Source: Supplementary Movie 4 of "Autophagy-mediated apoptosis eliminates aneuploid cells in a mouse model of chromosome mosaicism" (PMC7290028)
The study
The authors use reversine, a reversible inhibitor of the spindle assembly checkpoint, during the four- to eight-cell division of mouse embryos to cause chromosome segregation errors. They call the treated cells aneuploid and DMSO-treated controls diploid, and follow what becomes of such cells before, during and after implantation.

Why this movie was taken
It goes with the experiments that use a dye to follow cell death in living pre-implantation embryos. It shows one aneuploid embryo cultured in vitro, from the late 8-cell stage to the late blastocyst stage, with SYTOX Orange dead cell stain (5 µM) in the medium. The stain labels dying or dead cells; it is presumably the signal shown in green. The grey image appears to be transmitted light. Single panel, no labels. Imaging was by spinning disk confocal; the methods give stacks of about 65 µm with 2.0-2.5 µm steps, every 10-20 min, but the exact interval for this movie, the plane shown and the scale are not given.

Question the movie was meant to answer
Does SYTOX signal appear as this embryo develops, and if so, when and where?

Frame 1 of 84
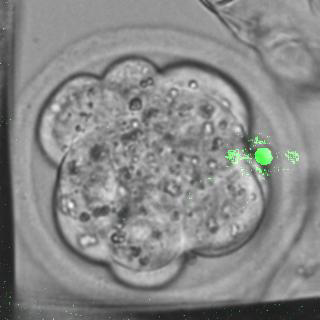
This is a mouse embryo at about the late 8-cell stage, enclosed in its zona pellucida. Normally its blastomeres flatten together through E-cadherin adhesion and cortical actomyosin tension, polarise, and divide into outer cells, which become trophectoderm, and inner cells, which later form epiblast and primitive endoderm. The trophectoderm then seals and pumps fluid to open the blastocoel. In this embryo, reversine has already silenced the spindle checkpoint during the four- to eight-cell division, so its blastomeres probably carry wrong chromosome numbers. SYTOX cannot cross an intact plasma membrane and fluoresces on binding nucleic acid, so it reports membrane rupture, a late step in dying; a cell in early apoptosis could still exclude it.

Compaction is under way but incomplete: blastomeres are closely joined in the centre, where their boundaries are hard to follow, while several still bulge outward as rounded lobes. No cavity has formed. The blastomeres exclude the dye, so none has visibly lost membrane integrity. The one strong SYTOX source is a small round body in the perivitelline space, in the groove between two blastomeres. Its size and position suggest a degenerating polar body, although a cell fragment is possible; the fainter patches flanking it are probably optical spread. It is therefore a pre-existing signal against which new death must be judged.

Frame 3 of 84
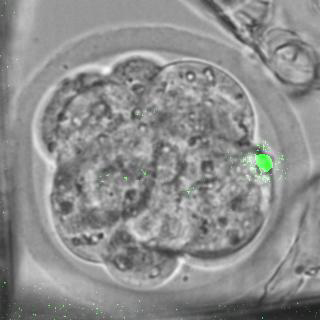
The embryo is still partway through compaction, with no division, cavity or new death that I can identify. The outer blastomeres keep the same rounded lobes and clefts, so cortical tension and E-cadherin contacts have not visibly drawn them into one smooth surface. The cell edges switch from dark to bright and different cytoplasmic granules come into view, which fits a change of focus, so the clearer internal contours should not be read as new cell boundaries.

The blastomeres still exclude SYTOX: the sparse specks over their interiors shift between frames and resemble those outside the embryo, with no filled nucleus or cell. The stained body stays in the same groove beneath the zona, as expected for an already dead polar body or fragment. Its side patches change with focus, which strengthens the optical-spread reading. Intact membranes say nothing about chromosome content, so missegregation could already have occurred without causing lysis.

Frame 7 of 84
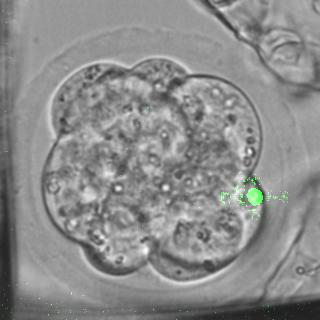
The embryo remains incompletely compacted, and its main visible change is a slow clockwise turn inside the zona. The outer lobes, the clefts between them and the SYTOX-positive body shift around the margin in the same direction, a little with each frame, while keeping much the same arrangement. This is most simply movement of the embryo as a unit, with the blastomeres held together by their contacts; drift in the perivitelline fluid or small shape changes against the zona could produce it. The stained body travels with its groove, so it is probably stuck to or wedged against the blastomeres rather than fixed to the zona.

The lobes have not flattened into a smooth surface, so compaction has made no clear headway, and I see no completed division or cavity. A granular, rounded region in the blastomere below the stained body becomes clearer, but it could be organelles, or an overlapping cell, entering focus. No blastomere fills with SYTOX, so none shows membrane rupture.

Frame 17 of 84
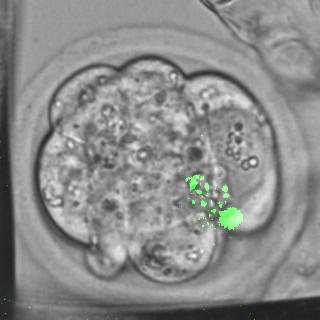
The embryo is probably beginning to form a blastocoel at the margin beside the stained body. There, a small pale, smooth-walled bulge appears and within a few frames swells into a large translucent dome with a sharply bounded region holding a cluster of granules. In mouse embryos, outer cells pump sodium through Na⁺/K⁺-ATPase, water follows, and tight junctions hold the fluid. Opposite the dome, the embryo remains lobed, so sealing may still be incomplete, and a swollen blastomere or bleb is an alternative.

SYTOX signal also spreads inward from the old body, from isolated specks to a mottled patch and then discrete bright spots. Because they now cluster on the inner side instead of flanking the body, they may mark nuclear fragments in a newly ruptured cell. No whole nucleus fills, however, and light scattered from the bright body could contribute, so persistence must decide. The body moves down with the bulge's edge; the earlier clockwise turn did not continue steadily.

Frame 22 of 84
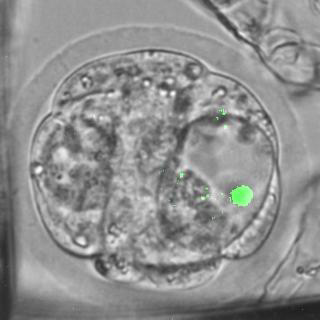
The embryo has reached an early blastocyst-like state: the dome persists and now reads as a fluid cavity, with a thin, stretched outer cell on one side and a granular cell mass on the other. The whole outline also widens slowly, which strengthens the blastocoel reading over a transient bleb. The clefts become shallower, so outer cells are probably flattening and sealing together as fluid pressure stretches them. The last step is abrupt and brings new contours into focus, so cavity growth there cannot be measured, and the dark bands between cells are not necessarily new boundaries.

The inner SYTOX spots first thin out, then brighten for two frames at nearly the same places, and mostly vanish in the last. They are brightest when the old body's own signal is about twice its usual area, and fade as it returns to normal. That weakens my earlier suggestion of a newly ruptured cell: a dead nucleus should keep its stain, whereas scattered light on the granules would follow the body's brightness. A few small spots lie farther off, among the dome's granules or at its upper rim, but none stays in one place. The original body persists but now overlaps the cavity. It could lie above or below it in the perivitelline space, or have been enclosed, so its outside position is no longer certain.

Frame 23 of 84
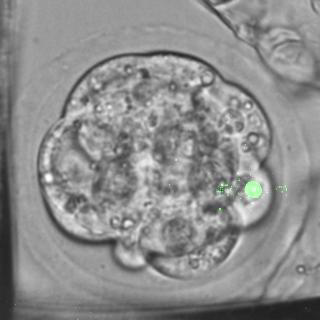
The embryo has probably lost blastocoel fluid: the large cavity is gone from view, granular cells fill its place, and the whole outline is slightly smaller, with deeper clefts between the outer cells. Early mouse blastocysts often collapse when a junction in the young trophectoderm opens, for example under pressure or during a division, then reseal and pump fluid again. Here the zona and cell contours also change focus, so a different plane could hide the cavity and account for some of the shrinkage. Re-expansion in later frames would favour collapse.

The SYTOX-positive body now sits within a clear, rounded lobe at the embryo's margin. This could be dead chromatin inside a polar body or fragment, making enclosure in the cavity less likely, although the lobe could also be a remnant of the dome or a bleb. The small spots beside it shift again, and a rounded, nucleus-like region in a neighbouring outer cell excludes the dye. Collapse therefore occurs without clear new membrane rupture.

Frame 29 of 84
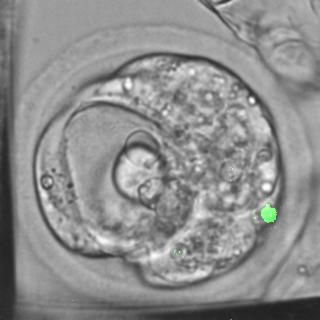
The embryo is building a fluid-filled blastocoel again, now on the side away from the SYTOX-positive body. A pale crescent widens with each frame into a large cavity, stretching the outer cell there into a thin trophectoderm-like wall. The whole outline widens by roughly 5-6%, recovering most of what it had just lost, which favours a real collapse followed by refilling. Sustained growth implies that sealing and ion-driven water entry outpace leakage. Fluid now gathers opposite the earlier dome, so either it redistributed between cells or the dome was a separate, transient pocket. The clefts between outer cells deepen at first, then largely smooth out, probably as the cells are stretched.

Inner cells bordering the cavity bear clear, rounded protrusions that change size and number between frames. These are probably membrane blebs, perhaps from early dying cells, but non-lethal blebbing or fluid vesicles are alternatives. They exclude SYTOX, so their membranes are not visibly ruptured. Early on, a stained spot lies for one frame on a dark granular body within a clear space near the outer wall, well away from the old body. It could be dead material, but it is not seen there again in this interval. The old stained body lies at the outer margin in a groove between cells, and the other small spots still come and go.

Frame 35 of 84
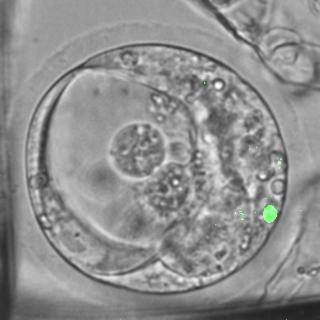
The blastocyst is expanding: fluid entry still outpaces leakage, so the cavity enlarges, the outer wall opposite the main cell mass thins, and most surface clefts smooth out. The whole embryo grows modestly and fills more of the space beneath the zona, as expected if a sealed trophectoderm is being stretched by internal pressure.

The protrusions I called blebs now look more like whole rounded cells or large cell fragments. Two granular spheres stay side by side in the cavity against the cell mass throughout, too persistent and organelle-rich for ordinary blebs. A small clear vesicle lies between the larger one and the mass. They may be poorly adherent or being shed, perhaps because of chromosome errors, but inner cells rounding for division are an alternative; neither visibly divides. Both exclude SYTOX, so early apoptosis is possible but rupture is not seen.

The old stained body now lies just inside the smooth outer contour, either wedged between outer cells or overlapped by them. Other specks remain transient.

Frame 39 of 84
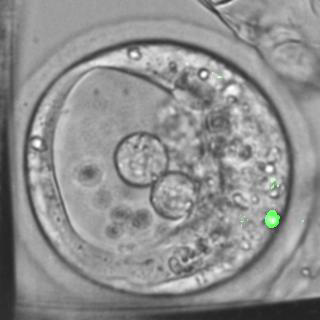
The blastocyst continues to expand slowly: the cavity stays open, the outline stays smooth, and its diameter rises a little in every frame, by about 3% in all. Focus shifts part-way through, but growth is even before and after that step, so the outer layer probably still seals well enough for fluid entry to exceed leakage. The notch between two outer cells disappears in the same step as the focus shift, so their flattening is less secure.

The two spheres in the cavity remain rounded, touching and undivided, now with crisp, separate margins. At roughly 10-20 min per frame, this persistence makes mitotic rounding less likely and favours poorly adherent or excluded cells, or large fragments. They may be sisters, but their origin was not seen. Several small round bodies also resolve near the cavity wall; they could be fragments, vesicles or droplets seen out of focus. None of these fills with SYTOX, so exclusion, if that is what this is, has not yet involved visible membrane rupture. The old stained body persists at the margin, and nearby specks still flicker without outlining a nucleus.

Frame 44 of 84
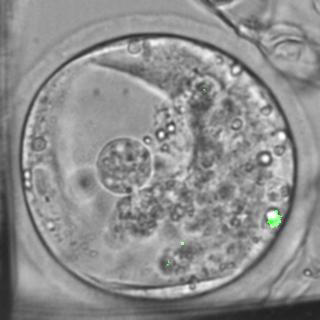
The blastocyst keeps expanding slowly: its outer contour widens by a few percent, pressing closer to the zona, as expected when a sealed trophectoderm retains pumped-in fluid. Focus also changes, so part of the gain may be optical. In the thin wall opposite the cell mass, a smooth oval comes into view, probably a trophectoderm nucleus, and it excludes SYTOX.

The two spheres part company in the image. The larger stays round and undivided, and shifts slightly into the cavity, which further favours a poorly adherent or excluded cell. The smaller loses its crisp outline, and coarse granular material lies where it was and beside it. It could have fragmented or rejoined the mass, but an abrupt focus change in the same step could simply hide it behind other cells. No SYTOX fills this area, so lysis is unsupported.

The old stained body remains at the margin, now beside a refractile droplet. A faint speck recurs on one granular cluster near the lower wall, too small to count as a dead nucleus.

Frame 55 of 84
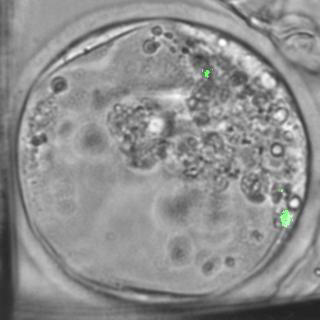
The blastocyst keeps expanding: its contour widens by roughly 6-7% and presses against the zona, so fluid entry through a sealed trophectoderm still outpaces leakage. The cavity now spreads beneath the cell mass, which is confined more to one side, although the viewed plane also shifts.

The first SYTOX source inside the embryo to last over consecutive frames appears at the cell mass's edge near the outer wall. A rounded, granular, vacuolated body lying in a clear-rimmed space is resolved there first, without stain. It then carries a compact stained spot for three consecutive frames, brighter each time. The spot is missing from the next two frames, whose focus differs, and returns at nearly the same place. This is probably condensed chromatin in a dying cell or fragment whose membrane has ruptured, perhaps already engulfed by a neighbour, though uptake was not seen and a small piece of debris is possible. It lies far from the old body, so scatter is unlikely. A second faint spot, close to the old body, sits where its flanking patches usually fall and is probably scatter.

The larger cavity sphere quickly loses its smooth outline, and a coarse granular clump occupies that region. It may have broken up, rejoined the mass or left focus; it shows no SYTOX, so death there is unproven. The old stained body persists at the margin.

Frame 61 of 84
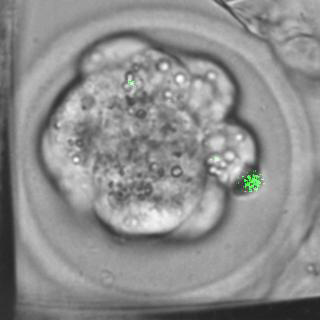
The blastocyst abruptly collapses. After staying expanded through most of this interval, it loses its cavity within a single frame step and shrinks by about a quarter in diameter, while the zona stays wide and a broad perivitelline space opens. Fluid probably escaped through a transient break in trophectoderm junctions, and cortical actomyosin, no longer opposed by pressure, pulled the stretched outer cells into thick, rounded lobes. Those cells exclude SYTOX, so the leak did not require visible lysis; re-expansion would show that they can reseal.

Collapse also leaves the old stained body on the outer surface, so my suggestion that it was wedged between outer cells looks wrong: it was probably pressed beneath the zona.

Before collapse, small SYTOX spots recur in the cell mass, one on a dark rounded body, with another faint spot inside afterwards. This supports limited inner death, although changing focus prevents tracking one source. A granular body in a clear, round space nearby may be an engulfed or shed cell; engulfment itself was not seen.

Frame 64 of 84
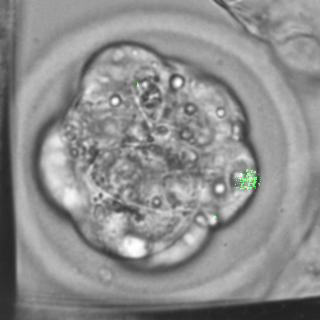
The blastocyst stays collapsed but seems to be starting to recover. No large cavity has returned, yet the outline lengthens by roughly a tenth along one axis and the clefts between the outer lobes beside the old stained body become shallower over successive frames. Outer cells are probably re-flattening against each other as junctions reseal and pumping resumes. Pale patches widen beneath the opposite margin and could be small fluid pockets, but focus shifts throughout, so they could also be clear cytoplasm. A renewed, growing cavity would settle this.

The inner SYTOX spot lies on a dark, granular rounded body for two frames, then is lost. A similar granular body ends up within a clear, finely bordered space, with only a speck beside it. This fits a dying cell or fragment, perhaps engulfed, whose stained part left focus. Other specks recur on refractile droplets in an outer cleft, where scatter is possible. The old stained body now overlaps the margin of an outer cell, probably because that cell has bulged beneath it. No whole outer cell takes up dye.

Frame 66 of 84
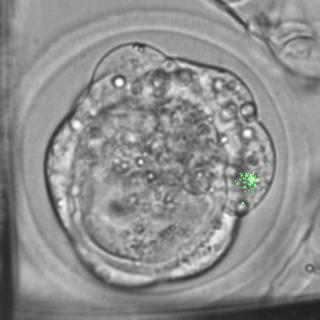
The blastocyst is re-expanding, which supports the recovery suggested last time. Its outline widens by roughly 4-7% over two frames, and the outer cells, lobed at first, flatten into a nearly continuous rim around a smoothly bounded interior whose lower part turns paler. Fluid is probably collecting there again as trophectoderm junctions reseal and ion pumping draws in water, although a sharp focus change in the first step exaggerates the new inner contour. Recovery is uneven: one outer cell still bulges as a clear, thin-edged dome with few granules, either a cell not yet re-flattened or a large bleb.

The outer cells still exclude SYTOX. The old stained body stays put while the neighbouring cell's margin extends past it, so that cell probably lies over or under it; uptake is possible but not shown. Within the cell mass, only tiny specks cross a dark rounded body for one frame, adding little evidence of death. The speck on the cleft droplet comes and goes, consistent with scatter.

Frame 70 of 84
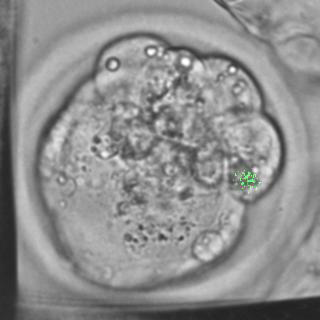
The blastocyst continues to re-expand, confirming that its trophectoderm resealed after the collapse. Over four frames its outline widens by roughly 5-8%, a pale cavity opens across the side away from the lobes, and the cell mass draws together at the opposite side with a clear lower edge by the last two frames. Ion pumping is probably outpacing leakage again, stretching the mural wall smooth. The outer cells over the cell mass still bulge, with sharper clefts, so my earlier "nearly continuous rim" does not hold there. Focus shifts, mainly in the first step, so the growth is approximate.

The old stained body may now be inside an outer cell. For three consecutive frames it lies beside a clear vesicle within a sharply edged, rounded compartment, well inside that cell's outer margin. Trophectoderm can take up dead cells and particles (PMC8085119), so this could be phagocytosis of a polar body or fragment; a cell folded over a body that is still outside remains possible, and it goes from compact to speckled with focus.

Rounded bodies with small internal spots in the cavity wall could be trophectoderm nuclei with nucleoli or vesicles; they exclude SYTOX. A knobbly cluster of vesicles borders the cell mass beside the cavity, perhaps part of a fragmenting cell or of the neighbouring wall, but it too is unstained. No inner spot recurs.

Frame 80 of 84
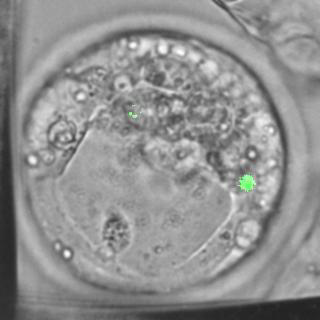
The blastocyst completes its recovery: the outer cells over the cell mass flatten until their last bulges and clefts merge into a smooth contour that presses toward the zona, while the outline widens by about 5%. The cavity becomes sharply bounded and the cell mass gathers against the opposite wall, as expected when resealed trophectoderm retains pumped fluid.

SYTOX now supports death inside the cell mass better than before. A large, crisply rounded body at the mass's cavity-facing edge is unstained for the first few frames. Midway, a small spot appears there and becomes a cluster on what is probably the same body. It is seen in five of the last six frames, shifting with the mass as the cavity grows. Its one absence coincides with loss of the old stained body too, so a plane or detection change is likelier than clearance. This is probably fragmented chromatin in a cell that rounded before its membrane ruptured, perhaps engulfed, rather than scatter. An earlier, faint two-frame spot lies elsewhere in the mass and is less secure.

The vesicular cluster beside the mass now appears within the lateral outer wall, as a rounded granular body that could be an outer cell's nucleus; a separate granular clump begins to hang from the mass into the cavity. A granular oval over the cavity persists unstained and could be a mural trophectoderm nucleus or clustered organelles. The old body ends up deeper inside the outer contour, beside the cavity's edge, which strengthens the case for uptake by an outer cell without proving it.

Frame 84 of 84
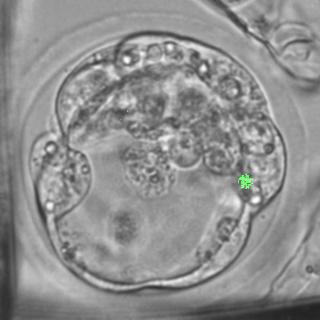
The blastocyst stays expanded for most of this interval, then partly deflates in the last step. The mural wall draws inward, polar outer cells bulge with deep clefts between them, and perivitelline space reopens, yet much of the cavity remains. One outer cell in the lateral wall, beside the cell mass, rounds into the cavity just before this, then protrudes on both sides of the wall. It is probably the cell that held the rounded granular body there. Rounding for mitosis could loosen its junctions and release fluid, but no chromosomes or division are visible, and ordinary contraction is an alternative.

The separate granular clump hanging from the cell mass persists throughout and comes into clearer focus, so it is a stable cell or aggregate rather than the wall body seen again. Smooth, rounded cells or blebs appear beside it; all exclude SYTOX. The inner stained cluster dwindles to a speck and is lost, even with the old body bright, so it may have left the plane or been degraded. The old body stays well inside the outer contour, at the base of an outer cell. The visible evidence supports limited, late death in the cell mass, without widespread lysis.

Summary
This mouse embryo builds a trophectoderm that seals and presumably pumps fluid, opening a blastocoel beside an inner cell mass. SYTOX reports cells whose membranes have ruptured. Times are frame numbers, because the interval is not given. At frame 1 the embryo is incompletely compacted and its blastomeres exclude SYTOX; an already stained body, probably a polar body or fragment, lies beneath the zona. A clear dome appears at 14-17 and reads as a cavity at 22. At 23 it is gone and the outline is several percent narrower, probably a first partial collapse. A lasting cavity grows on the opposite side from about 24-29, with two rounded, dye-excluding spheres in it at 31-41. The blastocyst expands steadily until it collapses between 60 and 61, losing about a quarter of its diameter, probably through a junctional leak. Re-expansion from about 64 to 80 shows that its trophectoderm reseals. It partly deflates at 84 as an outer cell rounds up, keeping much of its cavity. Small SYTOX spots appear in the cell mass late, but no outer cell visibly fills with dye.

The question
The movie answers partly. SYTOX is present from frame 1, but in a body that predates the recording. Spots near that body up to about 27 mostly follow its brightness and are probably scatter; a few farther off, as at 24, last one frame. The first internal signal to last over consecutive frames appears at 50-52 and returns at 55 and 57, on a vacuolated body at the cell mass's edge near the outer wall. Further spots appear on dark rounded bodies at 58-62. The best evidence is a cluster at 75-80, in every frame but one, on what is probably a rounded body that was unstained at 71-74; it is a speck by 82 and gone by 84. This supports limited, late inner-cell death. Changing focus prevents counting cells, and without a diploid control here, or chromosome data, the deaths cannot be attributed to aneuploidy. In earlier mouse chimeras, apoptosis was seen in 41.4% of reversine-treated inner cells but also in 19.5% of controls (PMC4820631).

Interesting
First, two granular spheres lie in the cavity at 31-41 without dividing or staining, and both then lose their outlines, still without stain. Poorly adherent cells may be excluded before they rupture; I am moderately sure they are cells or large fragments, but not of their origin or fate. Membrane and histone reporters would trace them, and E-cadherin staining would test adhesion.

Second, dead material may be taken up by living cells. The old stained body lies outside an outer cell at 61-62, in a rounded compartment within that cell's outline at 67-69, and deeper by 80. In mouse blastocysts more than a fifth of apoptotic nuclei lie inside neighbours, including trophectoderm (PMC8085119). I am only moderately confident, since overlap in depth could look similar. Three-dimensional imaging of mosaic membrane labels and LysoTracker alongside SYTOX would test uptake; a caspase sensor would show deaths that SYTOX misses.

Third, the collapse and recovery occur without visible outer-cell lysis, so junctions probably open and reseal. I am confident of the volume change but not its cause. Cavity tracers with ZO-1 and histone reporters would test whether mitosis opens junctions. Diploid controls would show whether collapse is commoner after reversine.

